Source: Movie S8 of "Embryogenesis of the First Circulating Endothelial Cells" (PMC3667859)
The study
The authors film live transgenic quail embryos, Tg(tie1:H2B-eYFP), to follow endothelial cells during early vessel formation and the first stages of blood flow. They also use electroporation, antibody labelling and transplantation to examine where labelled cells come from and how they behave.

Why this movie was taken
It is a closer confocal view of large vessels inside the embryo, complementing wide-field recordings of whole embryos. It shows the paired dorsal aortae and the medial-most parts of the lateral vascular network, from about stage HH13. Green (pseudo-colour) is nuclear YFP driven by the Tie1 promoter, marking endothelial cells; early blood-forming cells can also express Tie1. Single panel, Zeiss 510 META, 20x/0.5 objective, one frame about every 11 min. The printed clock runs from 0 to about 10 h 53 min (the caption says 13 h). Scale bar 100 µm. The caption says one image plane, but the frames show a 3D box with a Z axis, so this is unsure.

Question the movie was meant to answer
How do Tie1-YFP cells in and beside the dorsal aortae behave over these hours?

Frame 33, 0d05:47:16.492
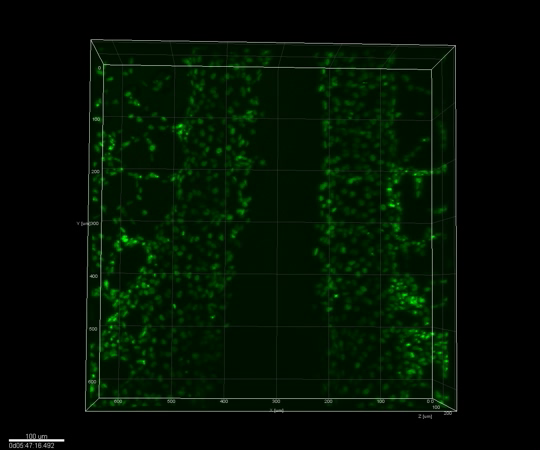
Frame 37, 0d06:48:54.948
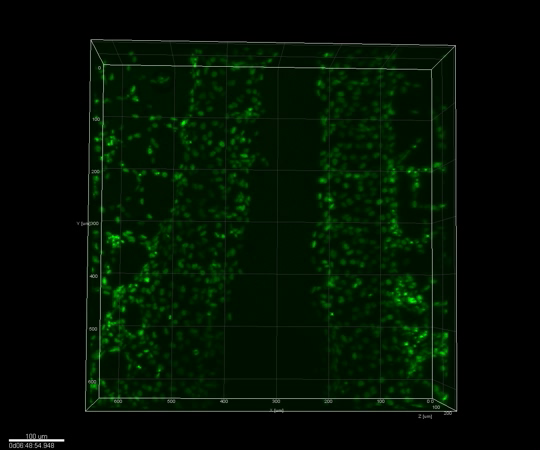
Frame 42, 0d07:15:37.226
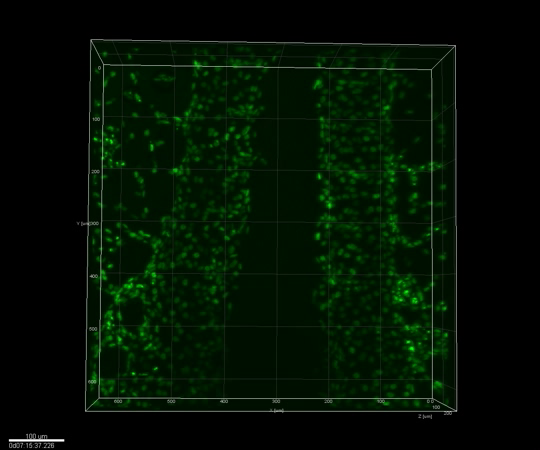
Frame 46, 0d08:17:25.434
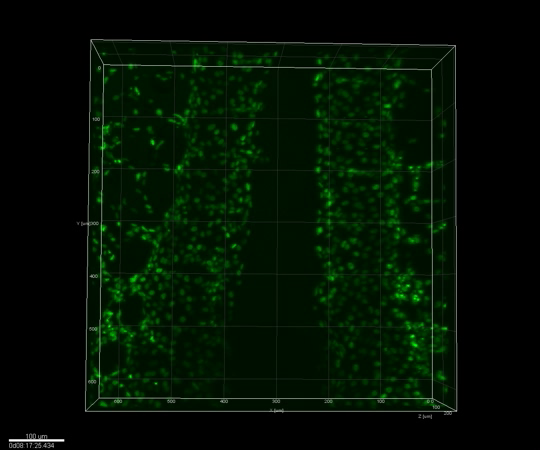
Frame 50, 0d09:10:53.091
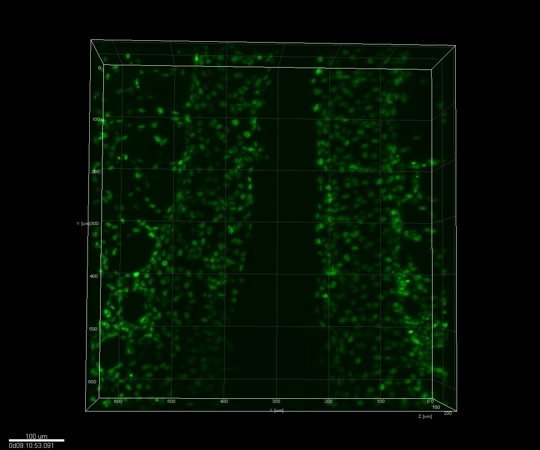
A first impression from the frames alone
One compact plexus cell travels along a file to the aortic border and stops there. The notes follow one nucleus over about 60 µm in small steps, with the file shortening behind it, until it halts at the border where it stays for several frames. This is the best single-cell case in the movie for recruitment from plexus to aorta, the question the movie was made for. Entry into the wall is not shown, and one cell does not establish a rule.

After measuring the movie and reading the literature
One small bright body reaches aorta's edge
In one live quail embryo, one small, bright labelled body crept about 58 µm along a string of vessel cells to the edge of the main artery in 99 minutes and stopped; afterwards it did not move along with the artery's wall cells, so the movie does not show that it joined them.

What cannot be tested comes first: the movie has a nuclear label in a projected 3D box, without lumen, membrane, depth or a cell-death marker, so neither entry into the aortic wall nor the state of the cell can be shown. The one available test of joining the wall came out against it.

One body, in one embryo, moves along a thin diagonal file beside the right-hand aorta. Between frames 31 and 42 it covers 57.5 µm toward the aorta in 99 minutes, peaking near 100 µm/h, then almost stops at the border. The kymograph line is continuous. About 58 µm remain after subtracting wall motion, and none of 21 consistently tracked nuclei moved as far in the same frames.

It is not a typical nucleus in this view. Its area is 17-24 µm², against 58-134 µm² in five clean readings of two neighbours, and it lies below the 5th percentile of 146 aortic nuclei. It stays compact for about 3.8 h, except where it blurs into a neighbour, which argues against mitosis. Its integrated signal is higher than the neighbours' in a small window but overlaps them in a larger one, so a condensed nucleus and a smaller body are both possible. One dim companion is left 10-22 µm behind. That it also passes another was seen by eye only, and peak finding did not confirm it.

After the stop, aortic wall nuclei keep moving rostrally. Over frames 42-50 the body moves 0 µm along that axis; the median of 34 aortic nuclei is 15.7 µm, none moved as little, and neither did any of four nuclei within 30 µm. Two of three cord nuclei did. The body behaves like part of the branch rather than of the wall, but three nuclei are few.

The favoured explanation, about 50%, is a living Tie1-YFP cell in an endothelial chain. Sato et al. 2010, in the same quail line with over a thousand tracks, reported chain migration, direction switching, ingress into the aorta and rostral movement of aortic cells. A dying body carried by endothelial cells (about 32%) and a blood-forming or rolling cell (about 14%) remain open.

The source paper stresses cells leaving the aorta and mentions lateral branches only as another source of circulating cells; none of the five figures viewed shows this experiment. Three other movies could not test it, and within S8 only 1 of 38 compact tracks clearly travels this far, with no shared direction toward the aorta.

This is a real single event of a known kind; recruitment is not shown.

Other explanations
(1) A dying, condensed nucleus or apoptotic body carried by or between endothelial cells, about 32%. FOR: very small, persistently compact, beside a dim nucleus. AGAINST: integrated signal is not clearly below that of a whole nucleus (ranges overlap); no break-up seen. No death marker.
(2) A rounded blood-forming or rolling cell in the cord, about 14%. FOR: the authors' rolling cell in S10 moves at 0.04 µm/s (about 144 µm/h), the same order as the peak here; Fig. 1 shows Tie1-positive cells in blood, one small and bright. AGAINST: no lumen seen in this file; movement with flow from the aorta would be outward (inference; flow not measured).
(3) Mitosis, below 2%: compact for hours while moving; Sato reports a drop in speed at mitosis.
(4) Drift, repeated frames or mistaken identity, below 5%.
An end-on nucleus could also look small and bright; this belongs with the favoured explanation and cannot be excluded.

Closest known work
PMC2939056, Sato et al. 2010 (opened), same Tg(tie1:H2B-eYFP) line, about 1,225 validated tracks in the plexus/aorta region and 1,218 in the aorta. SAME: chains of endothelial cells in the lateral plexus, direction switching, ingress into the aorta, rostral movement of aortic cells. DIFFERENT: earlier stages (HH6-12); no persistently compact nucleus in the passages read. LEFT AS NEW: only a single compact body that stops at a branch mouth while wall cells move past.
PMC3667859, source paper (opened): traffic out of the aorta, rolling.
PMC4138559, mouse yolk sac review (opened): directed endothelial migration and fusion enlarge the vitelline artery; other species and site.
PMC5712531 (not opened, search summary only): endothelial and other non-professional phagocytes can engulf dead cells.

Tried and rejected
Passing a second nucleus: by eye a dim nucleus is ahead at frame 40 and behind at 42, but the peak finder gave no reliable separate peak for it at frames 40-41, so a pass is not established. Left-hand aorta: no matching file. Drift: rejected. A general rule that compact spots go to the aorta: not found in 38 tracks. Automatic tracking through frames 19-29 failed because the white box edge at x about 431-432 covers the spot, so continuity with the frame 6-23 spot is unproven. The 'boxcheck' patch in a check contains the drawn edge and was ignored, as was the trailing-nucleus reading at frame 38 in a check, which landed on a neighbour. A check stopped on a software error and was replaced by a check.

